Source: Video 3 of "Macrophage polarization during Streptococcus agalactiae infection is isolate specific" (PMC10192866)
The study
The authors expose macrophages derived from the human monocytic leukaemia line THP-1 (differentiated with PMA) to 12 live clinical GBS isolates and compare phagocytosis, surface markers, cell death and metabolism.

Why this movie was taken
It is one of four real-time movies (a non-stimulated control and three isolates) of macrophages with bacteria. Identified by file number and the supplement list; the frames carry no label. Here the macrophages receive isolate 203 (serotype Ib, ST-8, invasive, from blood, carries protein β), opsonised in human serum, at 10 bacteria per cell, at 37°C. The image is a single greyscale panel that looks like transmitted light; no fluorescent marker is stated for it. One image per 30 s, 360 images over a 3 h incubation. The paper states 600x magnification; there is no scale bar or clock.

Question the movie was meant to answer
How, if at all, do the shape, movement, contact with bacteria or other cells, and integrity of the macrophages change during 3 h with this isolate?

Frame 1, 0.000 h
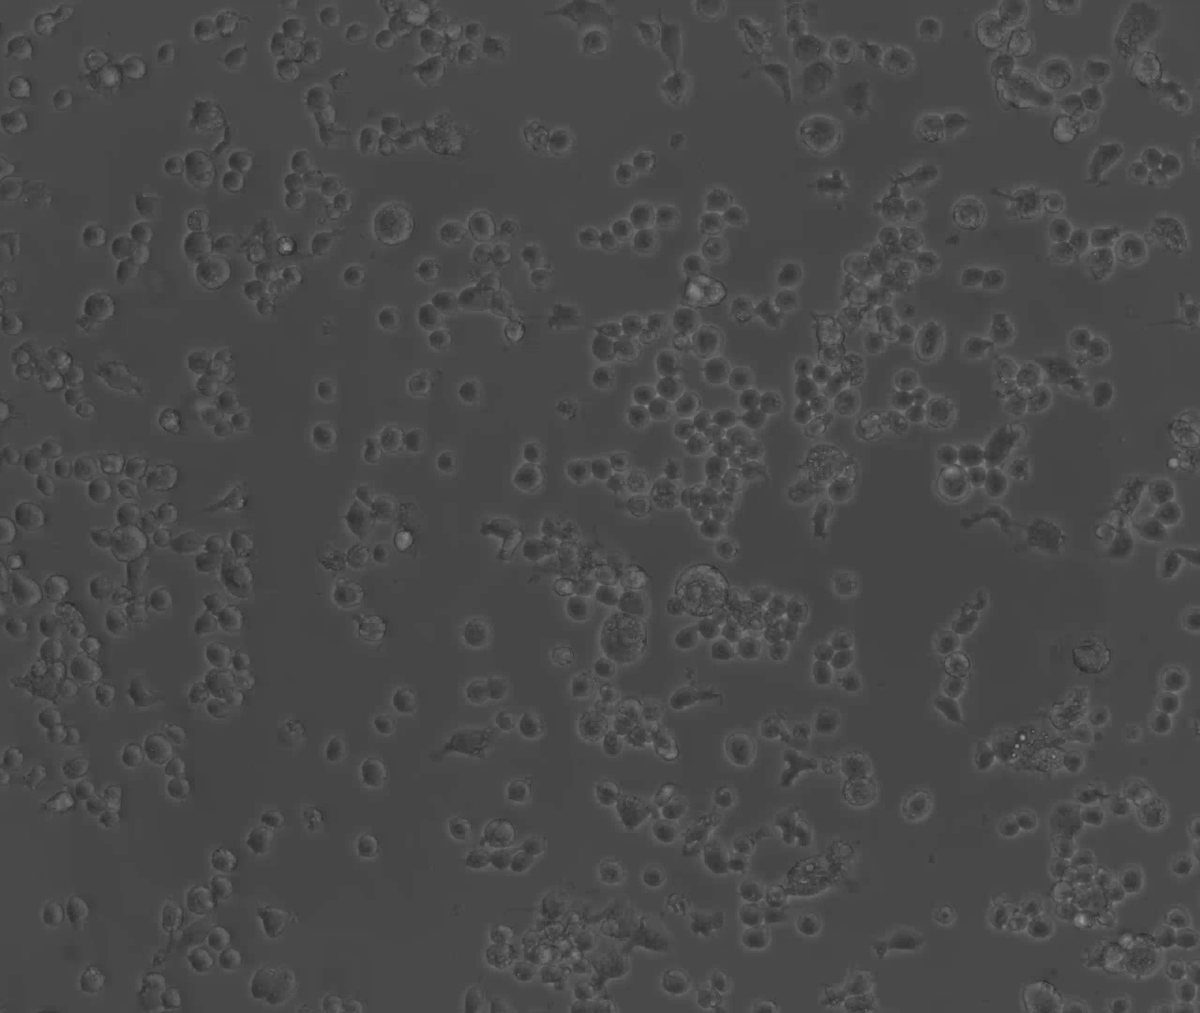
These are THP-1 macrophages: monocytic leukaemia cells that PMA has pushed out of division into an adherent, phagocytic state. Such cells normally probe their surroundings with actin-driven ruffles and protrusions. Serum opsonisation can coat the streptococci with antibody and complement fragments, which Fc and complement receptors bind, triggering actin to wrap the bacterium into a phagosome. GBS can resist: in other work, protein β binds factor H, which limits complement deposition, and IgA, and many strains make a pore-forming haemolysin. The experiment asks whether isolate 203 changes how these cells move, spread, cluster and survive.

At the start the population is mixed. Most macrophages are compact, rounded and phase-dark with smooth, intact outlines, many touching in chains and clumps, which suggests weak spreading or incomplete differentiation. A minority are flattened or elongated with tapering processes, the shape expected of firmly attached cells. Scattered larger cells have granular or vacuole-like interiors, probably more mature macrophages, and a few bright, irregular ones may already be damaged. This diversity is the baseline, so later rounding or vacuoles alone will not prove a bacterial effect. Individual cocci, about a micrometre across, cannot be identified securely here, so neither binding nor uptake can be judged, and one frame cannot show motility.

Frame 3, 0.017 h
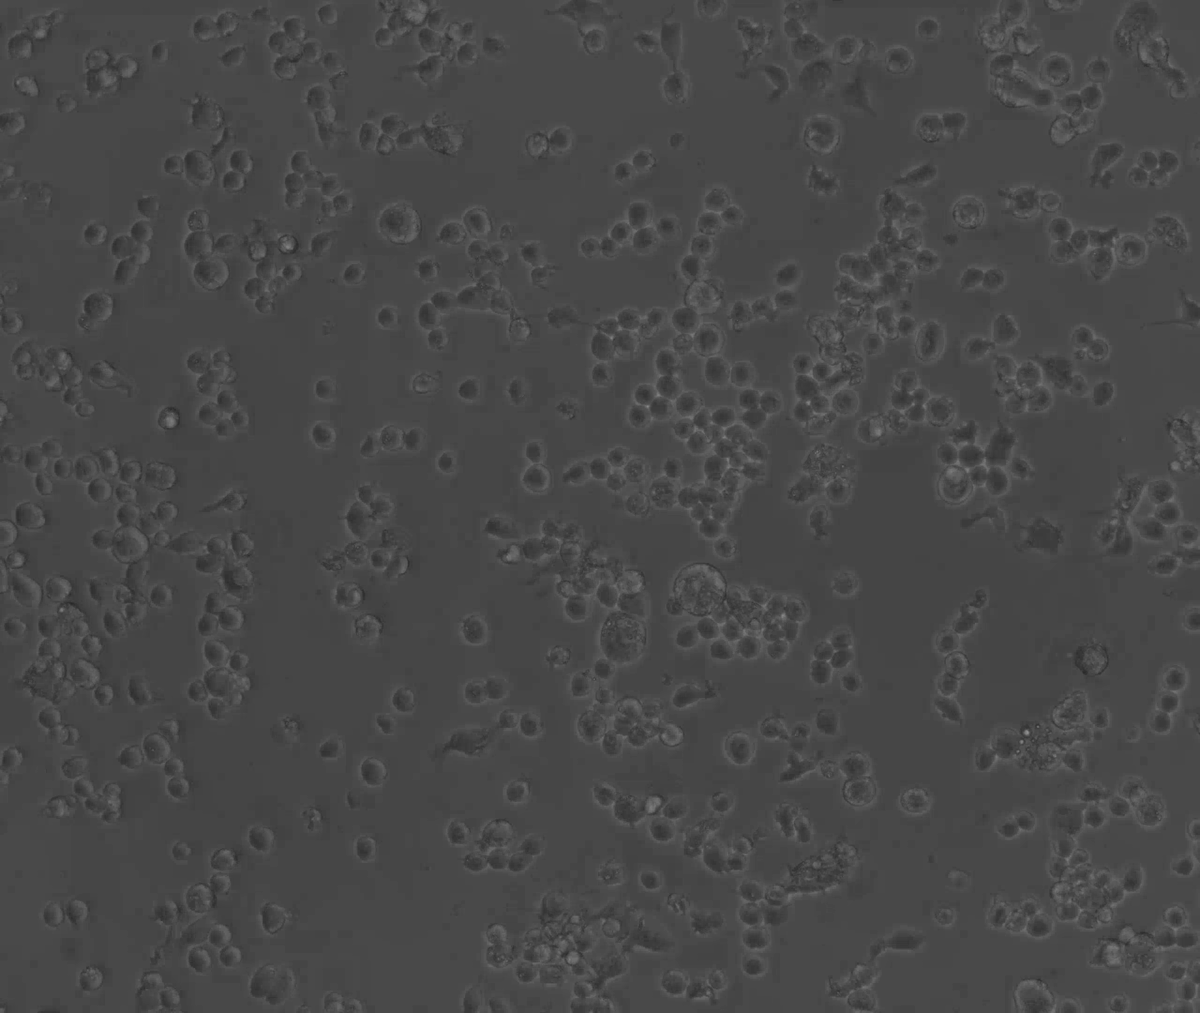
Within the first minute, a minority of macrophages actively remodel their surfaces while most rounded cells keep their outlines and places in the chains and clumps. One bright, lobed cell above the central cluster pulls in its lobes within about 30 s and becomes rounder and granular but intact, probably by actomyosin contraction of blebs or ruffles. This weakens my earlier suggestion that bright, irregular cells may be damaged: at least this one looks dynamic or loosely attached, not ruptured.

Attached cells also change shape, and a small ruffled cell left of the cluster now has a thin process reaching toward its neighbours, consistent with actin-driven probing. A compact cell appears within 30 s in a gap that was empty and shifts nearly a cell diameter by the next image, so it is probably drifting or rolling rather than settled, because crawling is usually much slower.

Cocci still cannot be resolved, and such fast remodelling could be normal surveillance or a response to handling, so it cannot be attributed to isolate 203.

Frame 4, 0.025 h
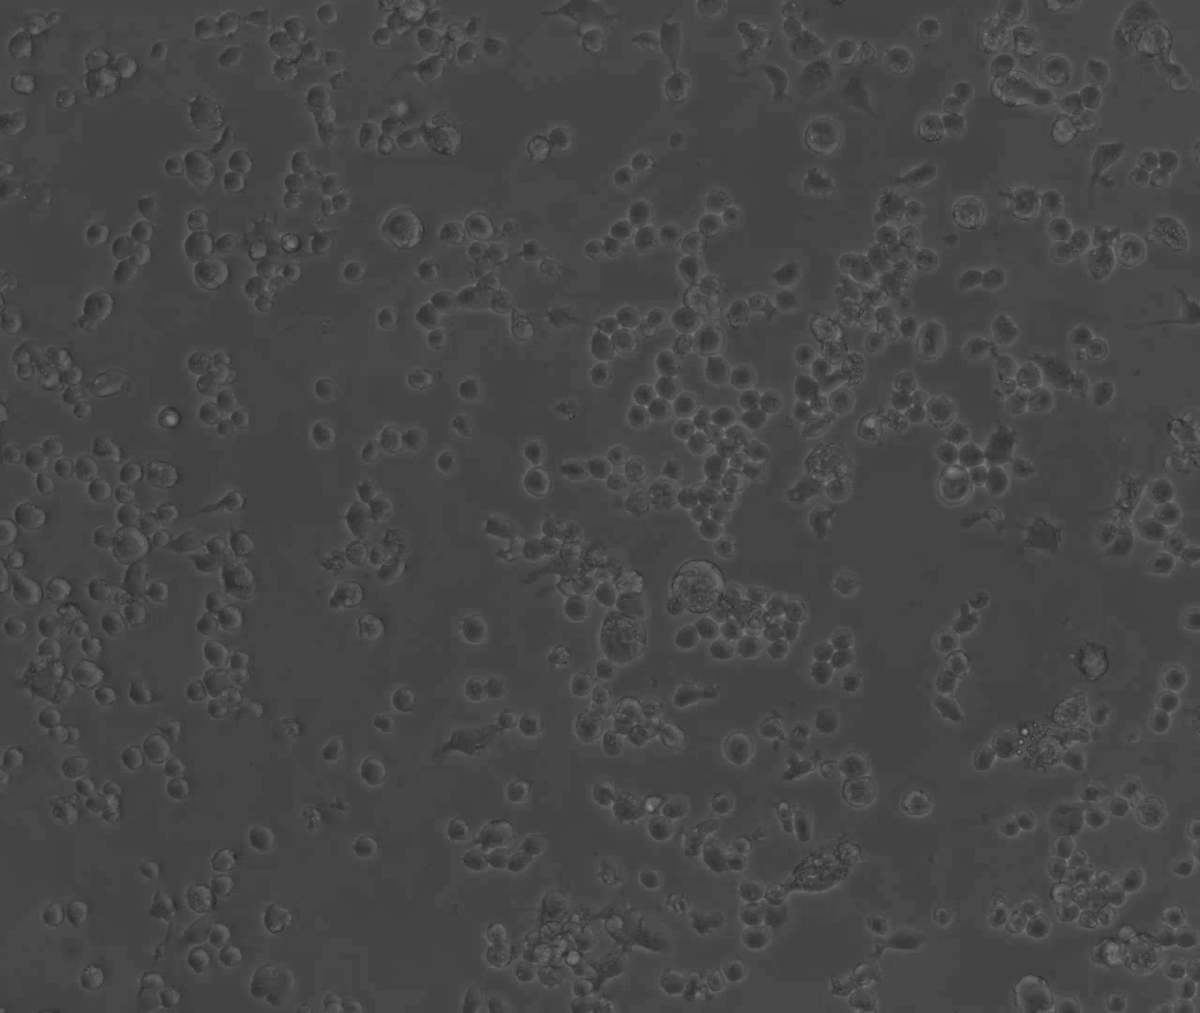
The surface remodelling runs in both directions: some macrophages extend or flatten while others draw in. In the short chain just left of the central cluster, the end cell stretches into a dark, flat bar, and a rounded cell in a chain farther up becomes angular, consistent with new adhesion gripping the substrate. Meanwhile a ragged, spiky cell above the right-hand cluster pulls in its longest points and compacts, though it stays ragged, probably as ruffles retract under cortical myosin. Rounded shape is therefore partly a passing state, which weakens my earlier suggestion that it mainly reflects poor spreading or incomplete differentiation.

Most dark, smooth cells still hold their places and contacts. The newcomer in the gap left of the central group moves again, almost three cell diameters in 30 s, toward another small group. That is far too fast for crawling, so fluid is probably carrying a weakly attached cell, and some arrivals at clumps need no attraction.

No cell clearly ruptures. With cocci unresolved, phagocytic cup formation cannot be separated from ordinary probing.

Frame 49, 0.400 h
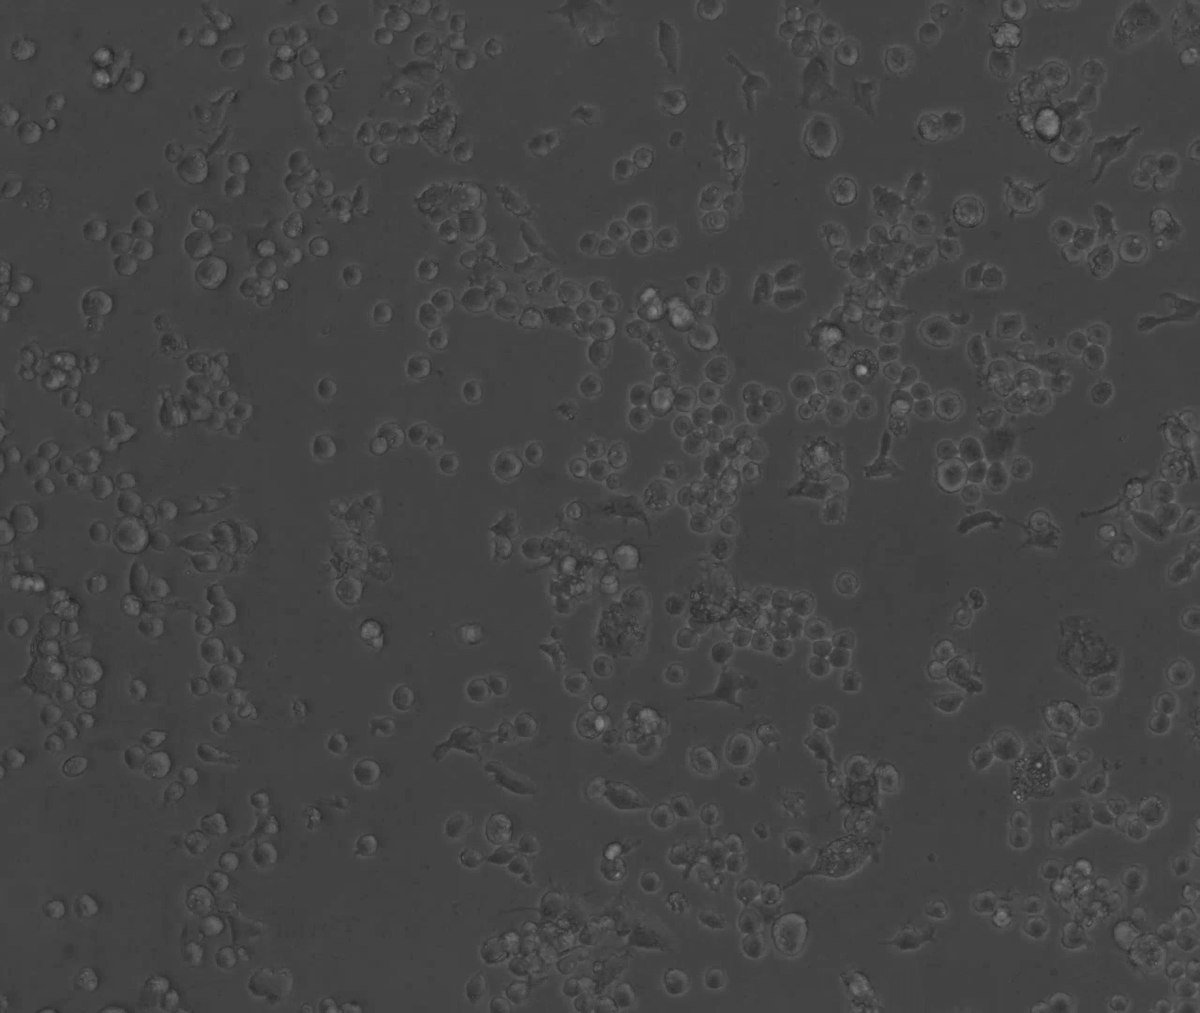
Over these 22 minutes the population diverges: some macrophages flatten and polarise, while others round up or stay compact. Spindle and star-shaped cells with long processes become more numerous, including one that emerges below the right-hand cluster and lengthens late in the interval. This fits actin-driven protrusion coupled to new substrate adhesions. A large cell beside the central clump keeps its round outline at first, then becomes a flat, granular patch by about 0.2 h, by spreading or collapse; an isolated one on the right broadens similarly near the end.

One macrophage in a small group beyond the right-hand cluster does something different. A large, granular, elongated cell contracts by 0.2 h into bright masses with vesicles around it, and by 0.4 h is a compact, strongly refractile body. Such shrinkage with blebbing resembles apoptosis, but without a death marker extreme rounding cannot be excluded.

Other bright rounded cells appear in and around the clumps, one in the central cluster for about 15 minutes, probably sitting higher on loosened contacts. Many contacts persist and there is no widespread lysis. Unstimulated macrophages in the control movie also extend spindles and brighten as they round over the same period, so these common changes need no bacteria. Uptake remains unresolved.

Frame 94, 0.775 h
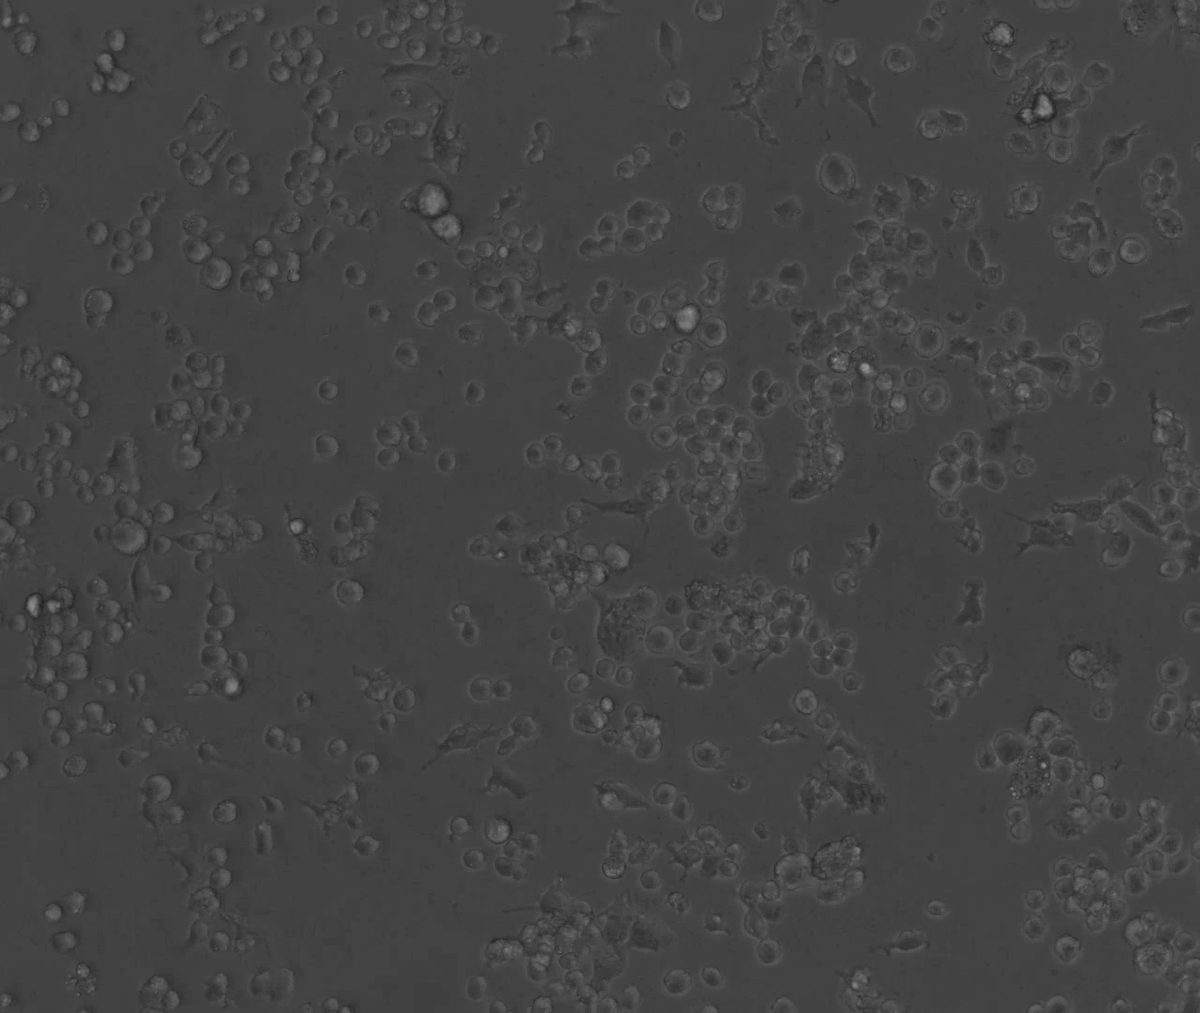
The macrophages keep switching between gripping the substrate and rounding up. The clearest reversal is the large granular patch above the central group: it draws into a bright, raised mass within about four minutes, becomes lobed, and ends as two adjoining bright, round bodies. Myosin contraction with loss of adhesion probably drives this. Two overlapping cells separating is likelier than division, since PMA normally halts the cycle, but division cannot be excluded.

Low in the field, a granular cell retracts its long tail and becomes compact and ragged, with a large rounded cell now beside it. The isolated granular cell on the right thins into a fainter patch with a compact cell over it, so extreme spreading or loss of its contents are both possible. Meanwhile, elongated cells nearby form a branching bridge to the right-edge cluster.

The condensed cell beyond the right-hand cluster does not reverse. By about 0.6 h it has become two unequal, dark-rimmed lobes with beads around them, and it keeps that form and place, which strengthens an apoptosis-like reading. A bright cell in the central cluster persists without rupturing, so brightness alone does not mean imminent lysis. Most macrophages remain intact, and bacterial uptake is still unresolved.

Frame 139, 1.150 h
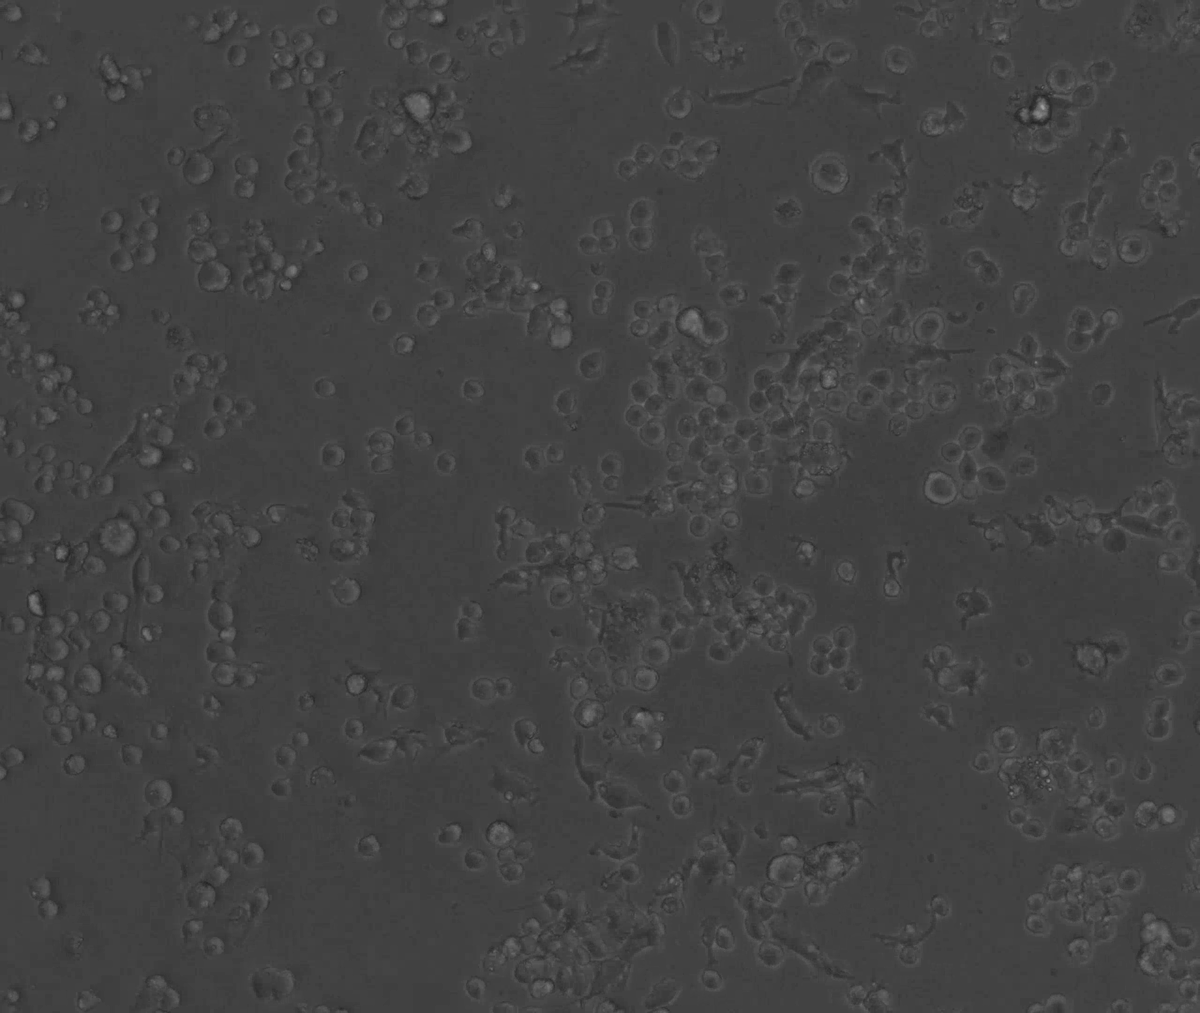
The macrophages now combine rounding with net travel, and some clumps gather neighbours. The two bright, round bodies formed earlier shift together, over several cell diameters, into the group above them; one stays bright while its partner dims, probably settling or spreading. Isolated cells nearby hardly move, so the pair is crawling, being pulled through contacts, or drifting while loosely attached. Passive movement would not show that they are healthy.

The gap between the central and right-hand clusters narrows as rounded cells fill it. Long spindle cells appear along the right-hand cluster from about 0.97 h and persist, and others stretch out elsewhere, consistent with polarised actin protrusion and traction on neighbours. The isolated granular patch on the right gathers into compact bodies, then one spiky cell, which favours reversible spreading over my suggested loss of contents, although an overlying cell complicates it.

Fine dark dots are now becoming denser in the spaces between cells, about 1.5 times as many per cell-free area in the right half as at 0.78 h, whereas the unstimulated control stays flat. They are probably streptococci settling or multiplying outside the macrophages, which updates my view that bacteria cannot be seen. Widespread lysis is still absent, and uptake remains unresolved.

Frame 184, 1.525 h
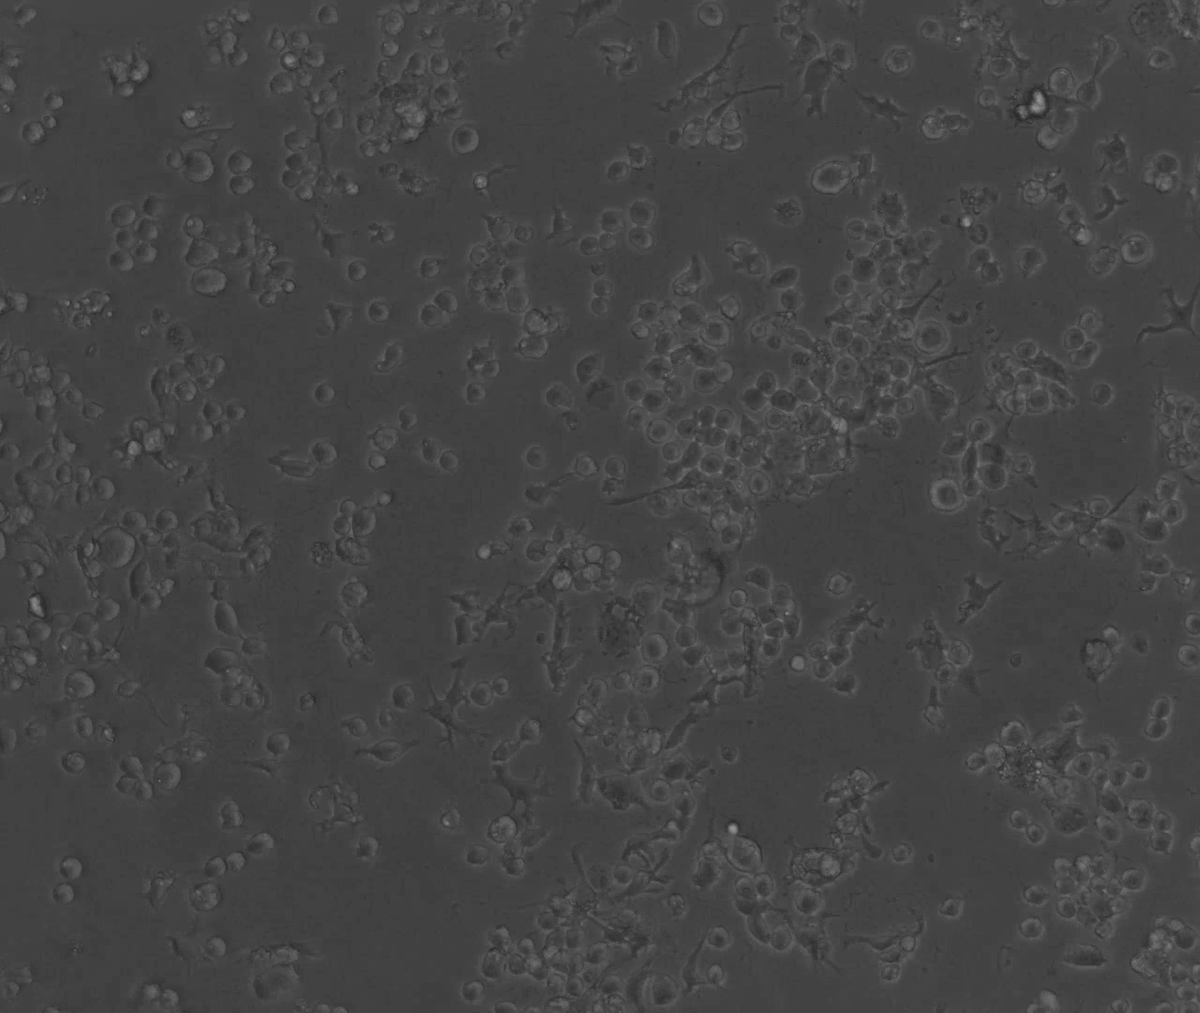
Some isolated macrophages now travel into groups rather than just changing shape on the spot. A slender cell below the clump that lies just beneath the main central cluster turns toward that clump, broadens, shortens and merges with its edge by about 1.33 h. To its right, a small cell with a hooked process becomes forked and long while staying in place, then moves roughly two cell diameters, mostly between about 1.37 and 1.47 h, to join a compact group. Extension before directed travel favours actin-driven crawling over drift, the alternative I raised for earlier arrivals. Attraction by neighbours or bacteria is only a guess.

Contacts also lengthen: late in the interval, dark elongated cells bridge this clump to cells below, and star-shaped cells appear elsewhere, implying continued adhesion and traction. The bright cells in the central and upper groups lose much of their brightness without visible bursting, consistent with settling or flattening, and most macrophages look intact.

The dark dots outside the cells do not become much more numerous in this interval, but beside the right-hand cluster some now form short threads. Streptococci joined in chains would look like this, so the bacteria probably remain outside, close to the macrophages. Phagocytosis remains unresolved.

